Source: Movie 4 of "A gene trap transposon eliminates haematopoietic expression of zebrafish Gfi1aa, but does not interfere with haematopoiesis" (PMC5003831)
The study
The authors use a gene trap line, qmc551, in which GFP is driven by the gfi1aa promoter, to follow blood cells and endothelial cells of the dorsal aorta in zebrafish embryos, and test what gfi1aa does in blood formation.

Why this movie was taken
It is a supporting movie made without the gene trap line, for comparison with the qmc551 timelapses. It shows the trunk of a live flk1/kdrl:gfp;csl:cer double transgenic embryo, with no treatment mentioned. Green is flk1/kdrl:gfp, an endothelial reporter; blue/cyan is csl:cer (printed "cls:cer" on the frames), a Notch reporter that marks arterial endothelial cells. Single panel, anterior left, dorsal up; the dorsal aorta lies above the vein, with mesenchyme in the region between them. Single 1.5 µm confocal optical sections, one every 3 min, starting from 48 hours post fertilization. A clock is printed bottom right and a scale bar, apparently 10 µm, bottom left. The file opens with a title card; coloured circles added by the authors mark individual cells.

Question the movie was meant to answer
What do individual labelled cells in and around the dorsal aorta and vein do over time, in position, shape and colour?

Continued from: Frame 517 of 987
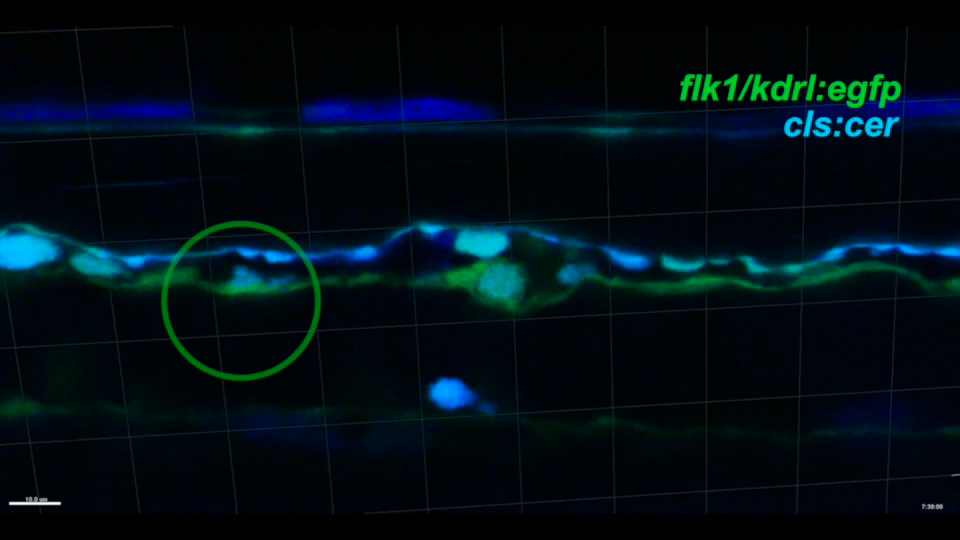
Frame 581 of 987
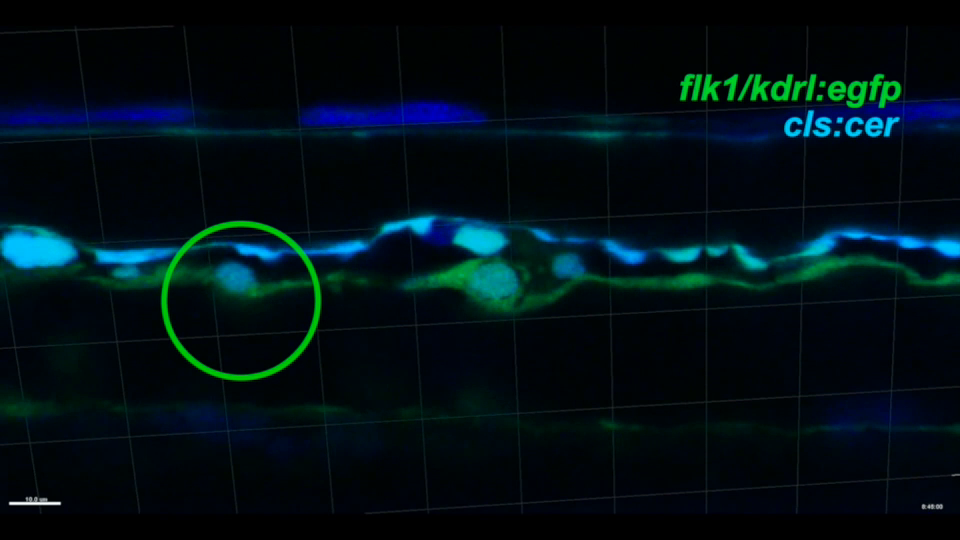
The tailed cell in the vein breaks free. After 7 h 39 min its tail is gone; by 7 h 45 min it is a smooth sphere clear of the floor and displaced farther anterior, downstream, and by 7 h 48 min it has left view. Its release into flow is therefore seen almost directly, within about 10 minutes of its leaning over.

The circled Notch-reporter-positive, GFP-poor cell is probably trying to enter the vein through its roof. It gathers into an oval against the GFP-positive venous endothelium by about 7 h 54 min. Around 8 h 15 min that endothelium bulges toward the lumen beneath it; the cell slips almost out of view by 8 h 24 min, then returns. At 8 h 36 min it pushes a narrow ventral lobe past the roof line with little GFP covering it, an hourglass outline that suggests squeezing through a small endothelial opening. The lobe is gone by 8 h 39 min and the cell sits round at the roof to 8 h 48 min, so it has withdrawn or the lobe left the section; crossing is not complete.

The aortic-floor cell and the cupped cell hold their places, so close contact with venous endothelium does not lead to prompt entry. Just posterior, the GFP-poor cell rounds up within the endothelium-lined cavity.

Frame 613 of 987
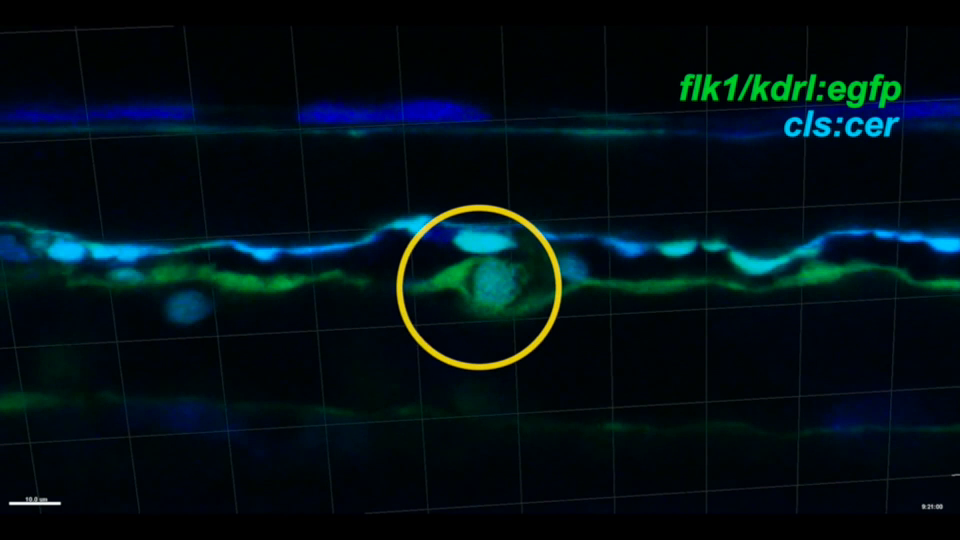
The circled Notch-reporter-positive, GFP-poor cell has very probably completed entry into the vein through its roof. It is still round at the venous endothelium just after 8 h 48 min, shows as a dim smudge beneath the roof near 9 h, and within minutes is a sharp sphere on the lumen side. The loss of its lobe was therefore a pause, and the final passage was much faster than the hour spent at the roof. The cell then drifts in small steps to about 9 µm anterior, downstream, but remains near the roof to 9 h 21 min. Free blood flow would have removed it, so an unseen tether or adhesion probably holds it. The venous roof above looks largely continuous, as if the opening has closed.

The newly circled cupped cell has not entered; a dark rim now separates parts of it from its venous cup, suggesting looser contact. Far anterior, the sub-aortic mass shortens and shifts posteriorly, consistent with renewed crawling.

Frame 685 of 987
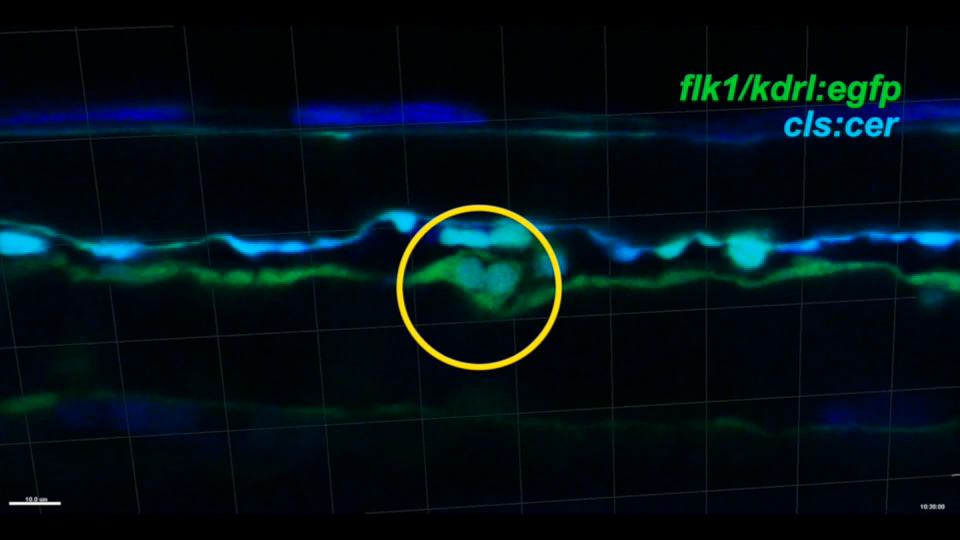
The cupped cell divides in place beneath the aorta. It is a single sphere about 9 µm across at 9 h 21 min; at 9 h 30 min it has stretched along the vessel axis to about 11–12 µm, with a bright middle between two darker patches that could be separating chromosomes excluding the reporters. A cleft cuts it at 9 h 33 min, and by 9 h 36 min two smaller round bodies with similar levels of both reporters lie side by side in the same venous cup. The dark rim I read as looser contact was therefore perhaps mitotic rounding. In other zebrafish work at this age, mitosis in the sub-aortic space is common (PMC6105311). Both daughters stay cupped to 10 h 36 min.

The cell that entered through the venous roof is carried off: it jumps about 9 µm anteriorly by 9 h 24 min, about 13 µm more by 9 h 27 min, and is gone by 9 h 30 min. Farther posterior, a double-positive sphere travels about 13 µm anteriorly along the venous roof between 10 h 12 min and 10 h 15 min, then vanishes, so not all labelled cells in the vein are GFP-poor.

A posterior double-positive aortic-floor cell changes from a lumen-facing cup to a plump sphere between about 10 h 12 min and 10 h 36 min, but remains in the floor. Above the pair, a second body appears beside the aortic-floor cell by about 10 h 24 min, probably a neighbour entering the section.

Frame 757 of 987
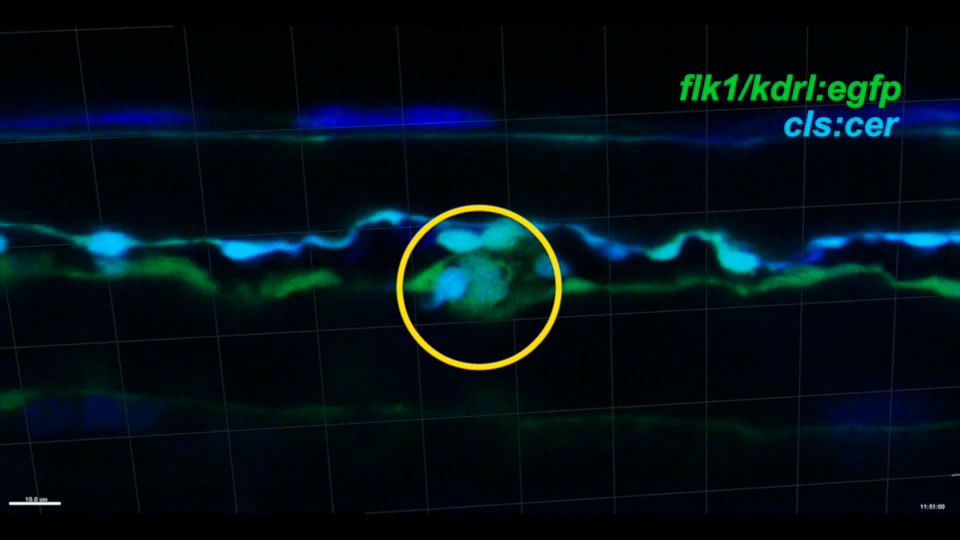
The nest beneath the aorta gains a third, very mobile cell. The daughters sit alone to about 10 h 48 min, but from 10 h 54 min a cell with much stronger Notch-reporter signal overlaps the anterior one, and by 11 h 3 min it lies at their anterior side. That is too fast for new reporter synthesis, so it probably crawled in from outside the section. It lies over to the posterior side at 11 h 18 min, back anteriorly by about 11 h 24 min, posteriorly again from 11 h 39 min to 11 h 48 min, and anteriorly at 11 h 51 min. Only one such bright cell shows in the nest at any time, so it is probably the same cell moving around its neighbours. At 11 h 51 min it pushes a short process past the anterior, ventral edge of the cup toward the venous lumen, a likely start of intravasation. A dimmer GFP-poor cell waits just posterior to the nest throughout and is distinct from it.

The posterior floor cell flattens again by 10 h 48 min and stays so, beside an arched stretch of floor; its earlier rounding was therefore not sustained progress toward release.

Farther anterior, a flat floor cell becomes plump from about 11 h 15 min, while a paler body beneath it comes to bridge the gap to the venous roof. This could be its ventral lobe or a separate mesenchymal cell; emergence is unproven.

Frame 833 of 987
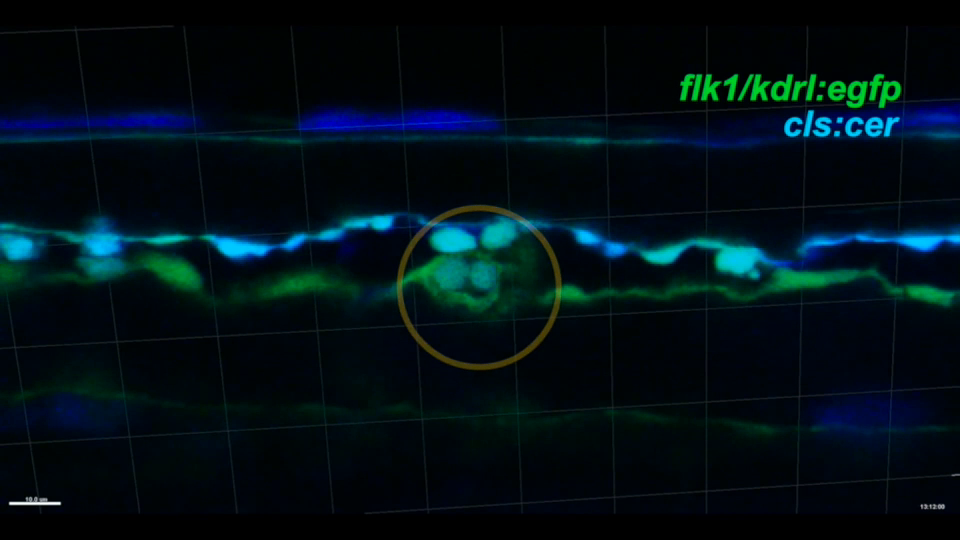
The third cell leaves the nest and very probably enters the vein. At 11 h 54 min its elongated body lies outside the anterior, ventral edge of the cup, beneath the GFP-positive venous endothelium; at 11 h 57 min it is a sphere on the lumen side, and by 12 h it is gone. Passage takes under 10 minutes, after about an hour in the nest, and its two reporters keep the same balance across the exit. A GFP-poor sphere also touches the underside of the venous roof far posterior at 11 h 54 min; where it entered was not seen.

The two daughters stay, mobile within the cup. They sit side by side near 12 h 6 min, lie end to end across the vessel axis by about 12 h 45 min to 13 h, and are side by side again at 13 h 12 min. They probably roll around each other while loosely held by the endothelium.

A GFP-poor, Notch-reporter-positive cell patrols just posterior. It reaches toward the nest with a thin process by 12 h 33 min, rounds up nearer to it within about 15 minutes, then elongates and is gone by 13 h 12 min.

The mesenchymal gap, about 3 µm deep at first in the posterior half, is now about 7 µm, giving cells more room. Far anterior, the paler body beneath the floor cell looks more separate, favouring a distinct mesenchymal cell.

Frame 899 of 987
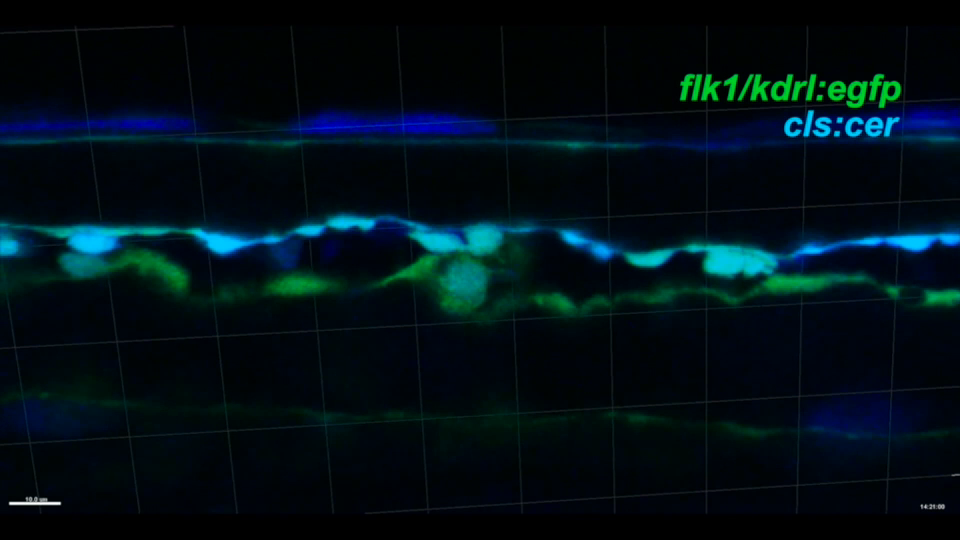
The two daughters keep rearranging within the venous cup. They are mostly side by side to about 14 h, overlap by 14 h 9 min, stand apart as two clear spheres at 14 h 15 min, and show as one rounded body about 10 µm across at 14 h 21 min. The clear pair minutes earlier means that one has slid behind the other or out of the section. GFP-positive endothelium looks thinner around the body's ventral side, but entry into the vein is not visible. At 13 h 18 min a Notch-reporter-positive sphere with very little GFP lies in the venous lumen just below the anterior edge of the cup, for one time point; both daughters are still cupped afterwards, so it is another cell, released nearby or passing.

Far anterior, the floor cell loses a faint lobe that had projected into the aortic lumen by 13 h 36 min, then flattens beneath a continuous arterial lining. Neighbouring endothelium may have closed over it. The paler cell below stays round and distinct, supporting two separate cells.

Beside the posterior floor cell, a second bright body appears from about 14 h and the two adjoin at 14 h 9 min, then form one longer mass, fitting a neighbour entering the section or, less certainly, division. Dim, GFP-poor Notch-reporter-positive bodies appear briefly in several intervessel pockets, probably mesenchymal cells crawling through the plane.

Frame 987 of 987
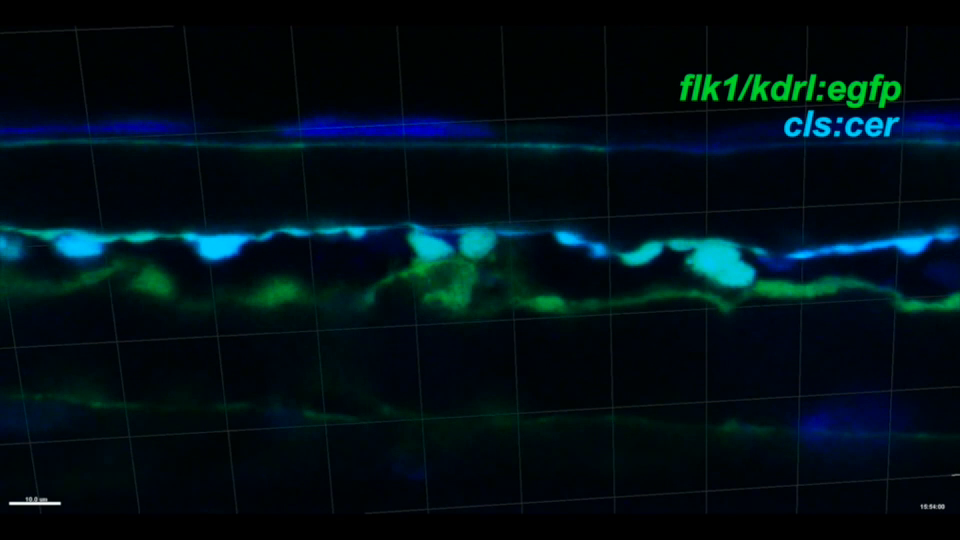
Both daughters very probably enter the vein, one after the other, through the anterior, ventral edge of their cup. One slides out beneath the venous endothelium at about 14 h 39 min, sits as a sphere on the lumen side at 14 h 42 min, then draws back, and both are in the cup again by 14 h 48 min. The first exit was therefore reversible, as if the cell were still attached. At 15 h 27 min a daughter lies outside at the same place and three minutes later is gone; its sister follows at 15 h 48 min, leaving an empty endothelial pocket, and by 15 h 54 min only folded, GFP-positive venous endothelium is left. This looks like a fixed exit into the vein. Loss of a cell into flow was not itself caught, and exit sideways from the section cannot be excluded. Both cells still carry both reporters outside the cup. The two cells above stay beneath the arterial lining.

Posteriorly, the double-positive floor mass resolves into two rounded bodies by 14 h 36 min. The posterior one lies lower, against the venous roof, draws back by about 15 h 21 min, then extends ventrally again. A thin Notch-reporter-positive lining passes above the mass, so these cells are probably emerging beneath closing endothelium, though release is unproven.

Far anterior, the paler mesenchymal cell disappears while a floor cell just posterior thickens ventrally.

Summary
From 48 hours post fertilization, the aortic floor carries strong Notch-reporter signal and the venous endothelium mainly kdrl:GFP, with labelled cells in the narrow mesenchyme between. In other zebrafish work, haemogenic cells bend out of this floor, round up and leave (PMC6105311). Here one double-positive floor cell bends by 2 h 27 min, becomes plump by about 3 h and later hangs beneath apparently continuous arterial lining, though release is never proven. A second cell crawls about 12 µm into a pocket of folded venous endothelium by about 5 h 10 min. It divides there at about 9 h 33 min, and both daughters very probably leave into the vein at 15 h 27 min and 15 h 48 min. A third cell visits them for about an hour and leaves by the same edge of the cup at 11 h 54 min. One Notch-reporter-positive, GFP-poor cell enters the vein through its roof near 9 h; another rises from the venous floor and breaks free by 7 h 45 min. The intervessel gap widens from about 3 to 7 µm in the posterior half, and a posterior floor mass appears to be emerging.

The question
The movie answers this well for position and shape. Floor cells flatten, bend and round up (frames 217, 271), mesenchymal cells crawl (391), a cupped cell divides (613–627), and cells pass into the vein through its roof (581–613) or from the cup (757–765, 915–921, 963, 981). Waiting lasts hours; each passage takes about 10 minutes or less and can reverse. These behaviours occur without the gene trap. No tracked cell switches reporter: the balance of the two signals hardly differs before and after crossing, and the cupped lineage stays double-positive for ten hours. No cell is followed from aortic wall to vein, so origins remain uncertain. The single thin section leaves detachment from the floor, and the final loss into flow from the cup, inferred.

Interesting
Venous endothelium folds into a cup before its occupant arrives, holds it and its daughters for about ten hours, then releases three cells at the same edge. It could be a temporary niche, an exit gate, or both. The repeated exit site is clear; function is a guess. Volumetric imaging with a membrane marker, plus ablation of the cup, would test it.

Division beneath the aorta (9 h 21–9 h 36 min) could expand blood precursors before they circulate; elongation and cleavage are visible. Sub-aortic mitosis was also seen in 31% of sequences in other zebrafish work (PMC6105311). Lineage tracing would show what the daughters become.

GFP-poor, intermediate and double-positive cells all reach the vein, so losing endothelial reporter is not needed for entry. The GFP-poor entrant waited about an hour at the roof, the double-positive lineage ten hours in the cup. With so few cells this may be chance; photoconverting aortic-floor cells and measuring both reporters with runx1 or cmyb during entry would test for separate lineages.

